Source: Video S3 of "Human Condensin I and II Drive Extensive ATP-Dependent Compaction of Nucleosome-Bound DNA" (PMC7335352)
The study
The authors purify the human condensin I and II complexes and use single-molecule fluorescence (TIRF) imaging to test how they act on DNA. There are no cells in the movie.

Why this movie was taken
To image condensin and DNA together. A 48.5 kb lambda DNA molecule, stained with YOYO1 (green), is tethered at one end to a lipid bilayer at a chromium barrier and stretched by buffer flow; the tethered end is towards the top, the free end towards the bottom. Condensin I carries Alexa Fluor 647 (magenta). The assay is run at 37°C, with 4 mM ATP. Left: narrow strip with the movie of the molecule. Right: kymograph of the DNA channel (position vertical, time horizontal), with the tracked position of the labelled condensin drawn over it as a line (magenta, may look white). Scale bars: vertical 2 µm, horizontal 60 s. A clock in seconds is printed in at least some frames.

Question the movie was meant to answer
Where is the labelled condensin relative to the DNA signal over time, and does the DNA's length or brightness distribution change?

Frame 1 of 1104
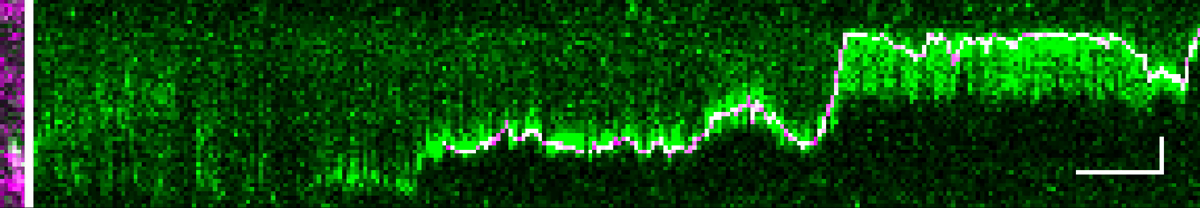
This is a reconstituted system: one 48.5 kb lambda DNA held at one end and stretched by flow, purified human condensin I, and ATP as fuel. Condensin I is a ring-like SMC complex, with SMC2 and SMC4 joined by the kleisin CAP-H and carrying the HEAT-repeat subunits CAP-D2 and CAP-G. In other single-molecule work, condensin binds DNA and uses ATP hydrolysis to reel it into a growing loop, an activity thought to help build mitotic chromosomes. Here, YOYO1 reports where the DNA lies and how densely it is packed, and Alexa 647 reports where condensin sits. Reeling in should shorten the DNA and gather its signal near condensin, whereas sliding alone should leave it extended.

At this moment the DNA is probably still extended: its stain is faint and spread out, with no dominant compact cluster at the start of the kymograph. Condensin signal lies in the half toward the free end and partly overlaps DNA, but one noisy frame cannot separate stable binding from complexes drifting past. The condensin track begins only about five minutes later. The kymograph already displays the whole run, including later DNA concentrated beside the condensin track and retreating toward the tether, so those events still lie ahead.

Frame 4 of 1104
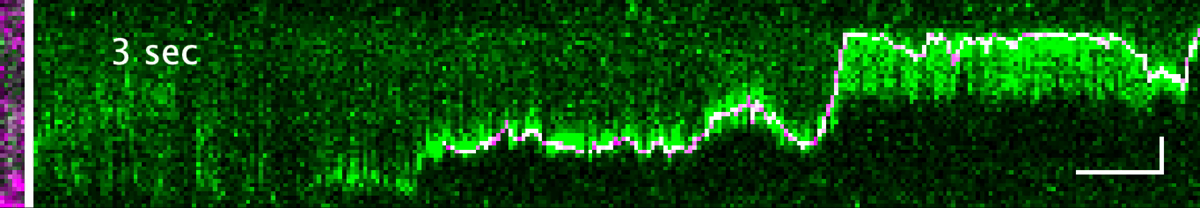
Condensin I has not yet formed a lasting association with this DNA. The condensin patch that partly overlapped the DNA in the opening frame has broken up by 3 s, leaving scattered signal along the strip and a patch closer to the free end, with no spot that can be followed between frames. That weakens stable binding as the reading of the earlier overlap. Complexes drifting past, or touching the DNA briefly before unbinding, fit better, though noise this strong could also hide a weak bound spot.

The DNA remains faint and diffuse, with no compact cluster building beside condensin. Its flickering signal probably reflects thermal motion of a molecule held at only one end, which carries segments in and out of the thin TIRF illumination. In other single-molecule work, condensin reels in roughly a kilobase per second, so 3 s would gather only a few of the 48.5 kb. This interval alone therefore cannot rule out very early extrusion.

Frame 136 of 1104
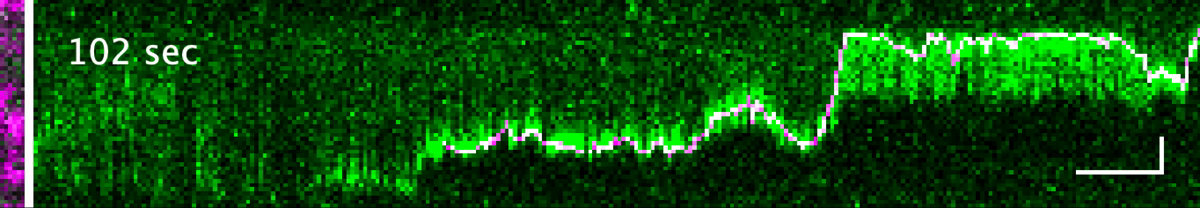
Condensin I has not yet shortened this DNA, but the molecule is not uniform either. Through 102 s YOYO1 signal still reaches out to the original free end, with no dense cluster and no retreat of that end. A faint, broad enrichment does lie partway along the molecule. It moves about 2–3 µm toward the tether over roughly 95 s and then disperses abruptly near 100 s. It follows the DNA axis, while the signal at the barrier stays steady, so dimmer illumination does not explain its loss.

A small early loop or loose cluster that drifted and was lost would fit, but so would a stretch of DNA lying closer to the surface until the molecule shifted. Its pace, about 0.03 µm per second, is far slower than the roughly kilobase-per-second reeling measured in other work, so sustained extrusion is unlikely.

Labelled condensin appears as patches that change place, one midway along the strip at 36 s and a stronger one toward the free end at 102 s, without a path joining them or tracking the enrichment. Brief encounters fit this best. Stable, ATP-competent loading is probably the slow step here, rather than reeling itself.

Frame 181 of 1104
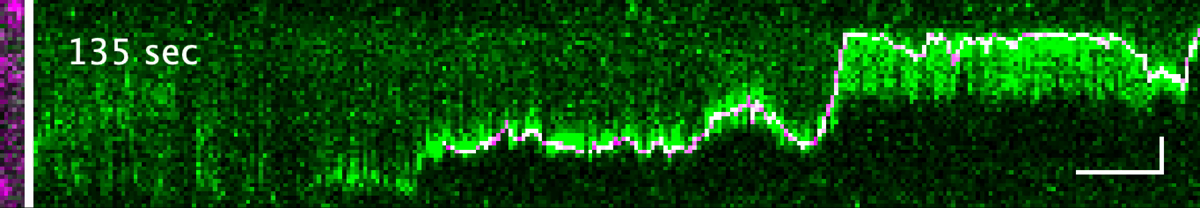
Condensin I still has not held on to this DNA, and the DNA remains extended. The condensin patch that was strong toward the free end at 102 s has dispersed by 108 s. Patches beside the DNA at 120–123 s also fail to persist, and by 135 s little signal is left on that stretch. Encounters lasting only seconds fit this turnover, although free complexes passing nearby would look similar.

The DNA itself is briefly clearer at 114 s, when YOYO1 forms a streak several micrometres long in the half toward the free end, matching a brighter column in the kymograph. DNA gathered into a loop should instead give a compact, persistent cluster. The streak then shifts sideways and fades, so the flexible molecule was probably fluctuating through the evanescent field. This strengthens the earlier view that the dim DNA signal reflects movement of an unreeled molecule, with loading still to come.

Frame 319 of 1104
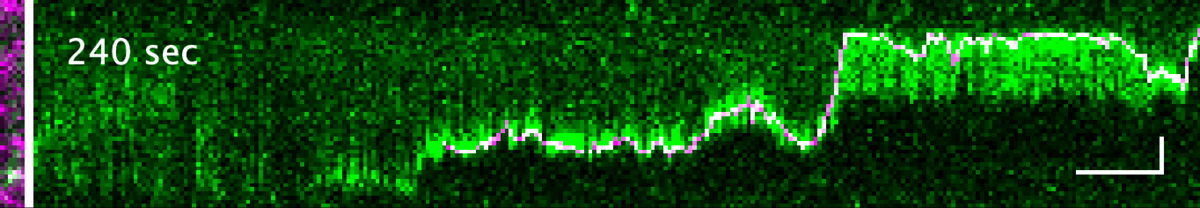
The DNA now forms its first compact cluster, near the free end, but condensin I cannot yet be shown to hold it. Through 186 s the DNA stays diffuse and condensin patches keep changing place, as before. From roughly 200 s the kymograph shows YOYO1 gathering in a band near the free end that lasts beyond 240 s, far longer than the streak at 114 s. The cluster is distinct in the strip at 222 s with little condensin on it.

Labelled condensin coincides with the cluster only in single frames, including 225 and 240 s, no more often than expected from complexes drifting across this stretch. Early loop extrusion would gather DNA this way, but so would local condensation or an end briefly held by the surface. An unlabelled complex could also be responsible, since not every condensin carries the dye. The cluster holds near the free end without retreating toward the tether, so major shortening has not begun.

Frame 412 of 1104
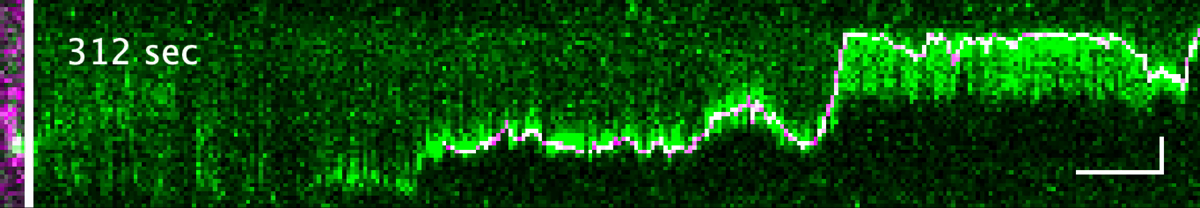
The DNA now shortens in one abrupt step, and labelled condensin becomes a recurring partner of the compacted DNA during that step. Through 270 s the cluster stays near the original free end, creeping slightly outward. By 279 s it has moved about 2–2.5 µm toward the tether, leaving little signal beyond it. It then brightens and holds position through 312 s, as expected if DNA was reeled in and kept.

More than half of the movement falls between 270 and 273 s, about 1.5 µm. Even fully taut DNA would make that some 1.5 kb per second, and incompletely stretched DNA considerably more, which is faster than the roughly 1 kb per second known for condensin. Release of an end held by the surface probably contributed, although release alone explains the later brightening less well.

Condensin coincides with the cluster at 273 s and again at 279–285 s, is weaker around 288–291 s, and then returns repeatedly. A labelled complex may therefore have been aboard while the DNA shortened, although noise this strong cannot show that it drove the step.

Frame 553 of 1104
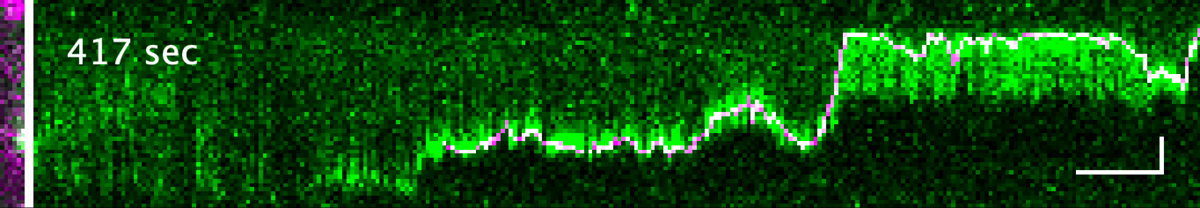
Condensin I now maintains the compacted DNA, with little net reeling. From 312 to 417 s the YOYO1 cluster stays dense with almost nothing beyond it toward the free end. Labelled condensin largely coincides with it, weaker at 363 s but clear again at 381–417 s. Such long co-retention supports a bound complex over the brief encounters seen earlier, although overlap cannot show how many complexes are present or which did the reeling.

The cluster moves up to roughly 1 µm toward the tether at about 330–345 s, carrying condensin with it, then returns by about 365 s. Reeling followed by slippage could explain this, but so could thermal or flow fluctuations of the tether-side DNA. The cluster also swings sideways, so it is not firmly glued to the surface. Probably flow drag on the cluster opposes further reeling; in other work, condensin stalls at less than about a piconewton. A paused motor that simply keeps its grip is also possible.

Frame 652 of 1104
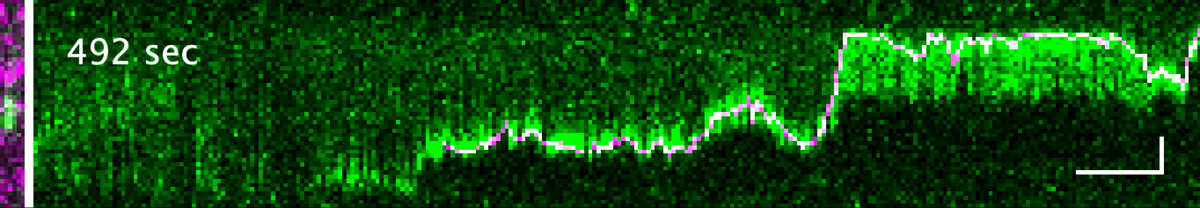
The DNA–condensin assembly holds its place until about 460 s, then shortens the tether-side DNA again. From 417 to 456 s, the dense YOYO1 cluster and labelled condensin stay together near their earlier position, extending the stable retention already seen. Between 468 and 492 s the cluster moves about 2 µm toward the tether, leaving no clear DNA behind. Condensin travels with it, as expected of a bound complex rather than one passing by.

Renewed reeling is plausible: 2 µm is at least about 6 kb, or 0.25 kb per second, and somewhat more if the DNA was incompletely stretched. That weakens my idea of a fully stalled motor, because drag evidently did not prevent movement. Elastic recoil during a flow fluctuation could also produce it, and the kymograph already shows a later return, so lasting compaction is not established.

By 492 s condensin lies on the tether-facing side, with DNA trailing toward the free end. A loop stretched downstream would look like this, but one frame cannot show it.

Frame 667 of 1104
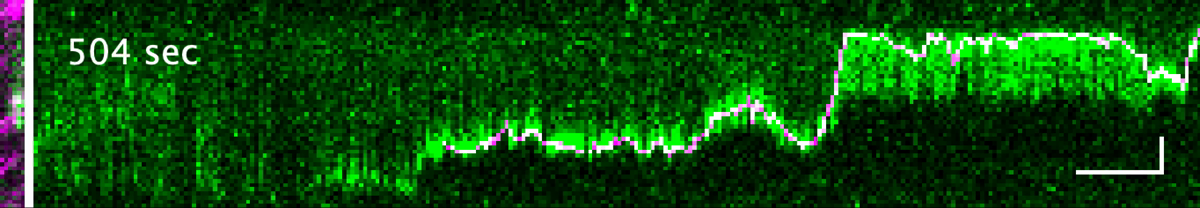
The assembly pauses here: condensin I keeps its grip on the compacted DNA, with no clear net reeling from 492 to 504 s. After the roughly 2 µm approach, the YOYO1 cluster and condensin hold within a few tenths of a micrometre along the DNA axis. An elastic recoil caused by a short flow dip should have relaxed by now, so this holding modestly favours retained, reeled-in DNA. A longer change in flow remains possible.

Condensin repeatedly sits on the tether-facing side of the cluster, clearest at 492–498 and 504 s, with 1–2 µm of DNA trailing downstream. That recurrence strengthens the downstream-loop idea raised at 492 s: flow would drag a loop behind the complex holding its base. At 501 s the offset blurs, and the kymograph shows DNA on both sides of the track around here, so a loop is suggested, not resolved. The cluster also swings sideways by about half a micrometre, probably because it still hangs freely from its tether.

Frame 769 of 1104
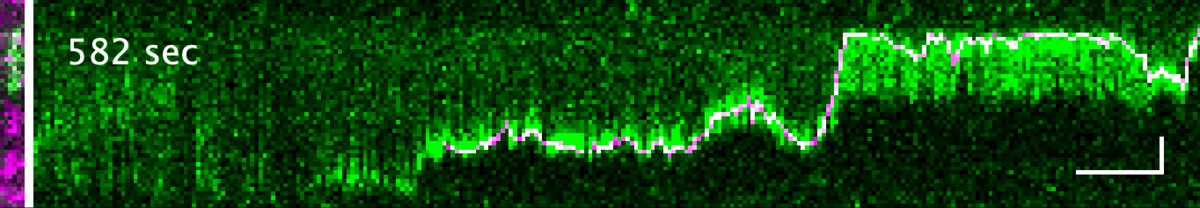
The condensin–DNA assembly first gives back its recent shortening, then reels in most of the remaining tether-side DNA in a fast run. Between about 519 and 549 s condensin and the compact YOYO1 cluster move back together by roughly 2 µm, so the pause at 492–504 s was not lasting compaction. Slippage under flow drag probably explains this, though a flow fluctuation could too.

From about 558 s the track climbs roughly 5.5 µm in about 20 s, reaching the tether end by 579 s. That is about 16 kb if the DNA was taut, or 0.8 kb per second, and more if it was incompletely stretched, close to extrusion rates known from other work. Condensin moves nearly twice as far as the DNA's downstream edge, which retreats about 3 µm, so YOYO1 signal now extends about 3 µm beyond it toward the free end. Simple recoil should move both together, whereas extrusion feeds DNA past condensin into a loop that flow stretches downstream. Sliding alone would not pull that edge back, so the loop reading is now much stronger.

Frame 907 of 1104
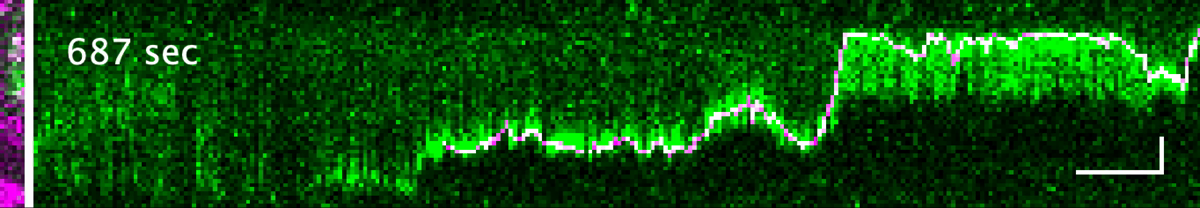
Condensin I now maintains a nearly fully reeled-in DNA, with its base at the tether end and little left to extrude. For most of 582 to 687 s YOYO1 stays dense over about 3 µm, with nothing clear beyond and condensin on the tether-facing side. The earlier free end lay roughly 8 µm from the tether; folding that DNA back on itself predicts a brighter structure about half as long, much as seen.

From about 609 to 630 s condensin drifts roughly 1 µm toward the free end, and the dense DNA's tether-side edge shifts with it before both return by 639 s. Slippage and re-reeling could do this, but the loop's outer edge should then move out by half that distance, and it hardly moves. Motion of another complex within the loop is also possible.

At 660–666 s the trailing DNA itself collapses: its outer edge retreats by about 1.5 µm and DNA and condensin merge into a compact spot at the tether end. By 669–672 s the DNA has stretched out again. With condensin already at the tether, reeling in tether-side DNA cannot explain this. A brief drop in flow, or temporary bridging within the loop, could.

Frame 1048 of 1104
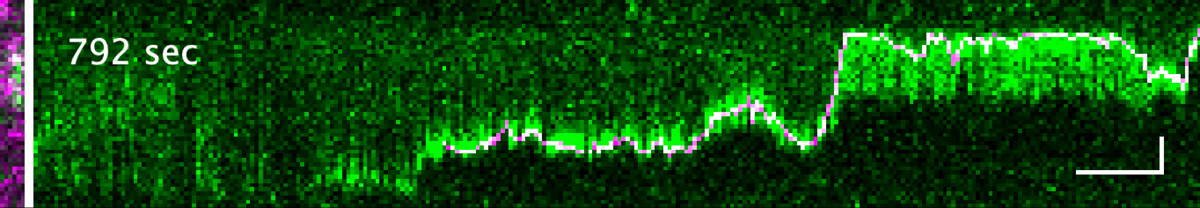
Condensin I holds the nearly fully reeled-in DNA for about 90 s more, then starts giving some of it back. From 687 to roughly 780 s its track stays at the tether end while YOYO1 signal remains dense over about 3 µm downstream. The DNA is brightest beside condensin for nearly all of this time, perhaps because the loop packs tighter or lies closer to the surface near its base.

From about 780 s condensin drifts toward the free end, moving roughly 1 µm by 792 s, and the tether-side edge of the dense DNA moves with it. The loop's downstream edge moves out by only about 0.5 µm, near the half-distance expected if DNA slips out of a loop whose base is retreating. The drift at 609–630 s lacked that outward shift. Stronger flow is a weaker explanation, because little tether-side DNA was left to stretch. Flow drag probably pulls DNA through a weakened grip, but condensin stays bound, so this is partial loss rather than release.

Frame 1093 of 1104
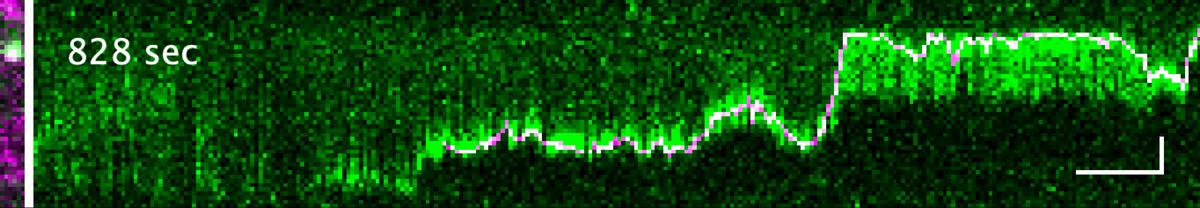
Condensin I gives back a little more DNA, the trailing loop then collapses into a compact cluster, and the whole assembly moves rapidly toward the tether. By 798 s condensin lies about 2 µm from its plateau position and the loop's downstream edge has moved out to match slippage. Within about 6 s, by 801–804 s, that edge snaps back roughly 1 µm and the loosely spread YOYO1 becomes a bright cluster about 1.5–2 µm long that overlaps condensin. The change resembles the brief collapse at 660–666 s but lasts, with the cluster holding its place until about 819 s. DNA has therefore packed together rather than slipped away entirely, either because complexes bridge it or because flow has weakened.

Between 822 and 828 s, condensin and the cluster move roughly 2 µm toward the tether. Renewed reeling fits, since about 6 kb of taut DNA in 6 s is near 1 kb per second. However, the cluster's downstream edge retreats at least as far as condensin, unlike the trailing edge in the run after 558 s. Extrusion into an already compact cluster could do this, but elastic recoil after a drop in flow remains a serious alternative.

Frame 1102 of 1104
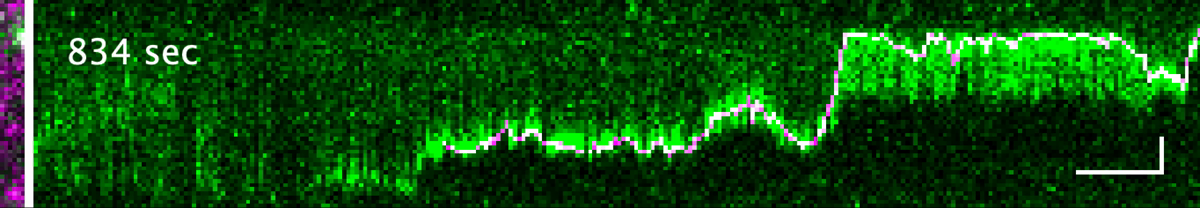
The condensin I–DNA assembly completes its return to the tether end as a compact cluster, with condensin still bound. The cluster barely moves from 828 to 831 s, then advances roughly 0.8 µm by 834 s, where condensin and YOYO1 overlap at about the earlier plateau position. Renewed reeling could drive this at about 0.8 kb per second or more.

The roughly 3 µm of DNA that trailed condensin during that plateau has not reappeared. Flow should stretch an open loop downstream, so either the loop is now held compact, perhaps by several condensins, or flow has weakened and the DNA has recoiled. After the similar collapse at 660–666 s the DNA reopened within seconds; here it has stayed compact for about 30 s. The cluster's sideways shift to the strip edge could hide some DNA, and the recording ends too soon to test persistence.

Overall, condensin stays with the DNA cluster through repeated shortening and partial reversal. The run after 558 s, with DNA left trailing downstream, remains the strongest loop-extrusion evidence here; this final approach is weaker.

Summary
ATP-fuelled condensin I can reel DNA into loops, shortening a molecule held at one end. Here the DNA stays extended for about 200 s, while condensin makes no lasting association; a faint, broad enrichment drifts toward the tether and disperses near 100 s. YOYO1 signal then gathers near the free end and jumps about 2–2.5 µm toward the tether at 270–279 s, partly too fast for known reeling. Labelled condensin recurs on the cluster from that step onward. The assembly advances again at 468–492 s, pauses, and returns by about 549 s. From about 558 s, condensin travels roughly 5.5 µm in 20 s, at least near 0.8 kb per second if the DNA was taut, and reaches the tether end. About 3 µm of dense DNA trails downstream, best explained as a flow-stretched loop. It collapses briefly at 660–666 s, reopens, and persists until about 780 s. Condensin then drifts back 2–2.5 µm without leaving the DNA, probably through slippage, and the DNA bunches up abruptly by 801–804 s. From 822 to 834 s the compact assembly returns toward the tether, by reeling or recoil.

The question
The movie answers the position and length questions clearly, but the mechanism only partly. At 135 s, condensin has no stable place on diffuse DNA, and at 201–270 s its overlap with the first cluster is no better than chance. From 273–285 s it recurs on the compacted cluster, and at 492 s it lies on the cluster's tether-facing side. From 579 s, as at 687 s, it marks the tether-side edge of dense DNA. The DNA shortens, partly re-extends and shortens again; its signal concentrates at or downstream of condensin. The 558–579 s run strongly supports extrusion, because condensin moves nearly twice as far as the downstream edge. The loop's two arms are never resolved, and no ATP-free control is shown. By 834 s, DNA and condensin overlap compactly.

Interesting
1. Compaction begins around 200 s, before lasting condensin signal appears. Unlabelled or several condensins may act together, or transient surface sticking may gather the DNA; the very fast start of the 270–279 s step fits release of a held end. Confidence is low to moderate. Two-colour condensin, photobleaching-step counts and a condensin-free control could separate these.

2. Condensin gives DNA back twice, at about 519–549 s and 780–798 s, yet remains bound. Its DNA anchor and its motor grip may fail separately, allowing slippage under drag; in yeast condensin, the kleisin and a HEAT-repeat subunit form a separate DNA anchor (PMC5651216). Confidence is moderate, because flow was not measured. Calibrated flow steps, with a bare-DNA tether as reference and DNA-anchor mutants, would test this.

3. The trailing loop collapses twice: at 660–666 s it reopens within seconds, while from 801–804 s it stays compact to 834 s. Additional condensins may bridge or nest loops, or flow may have weakened. Confidence is low. Sideways flow could open a simple loop, a bare-DNA tether in the same field would report flow, and washing out free condensin after loop formation would test whether late recruitment is needed.

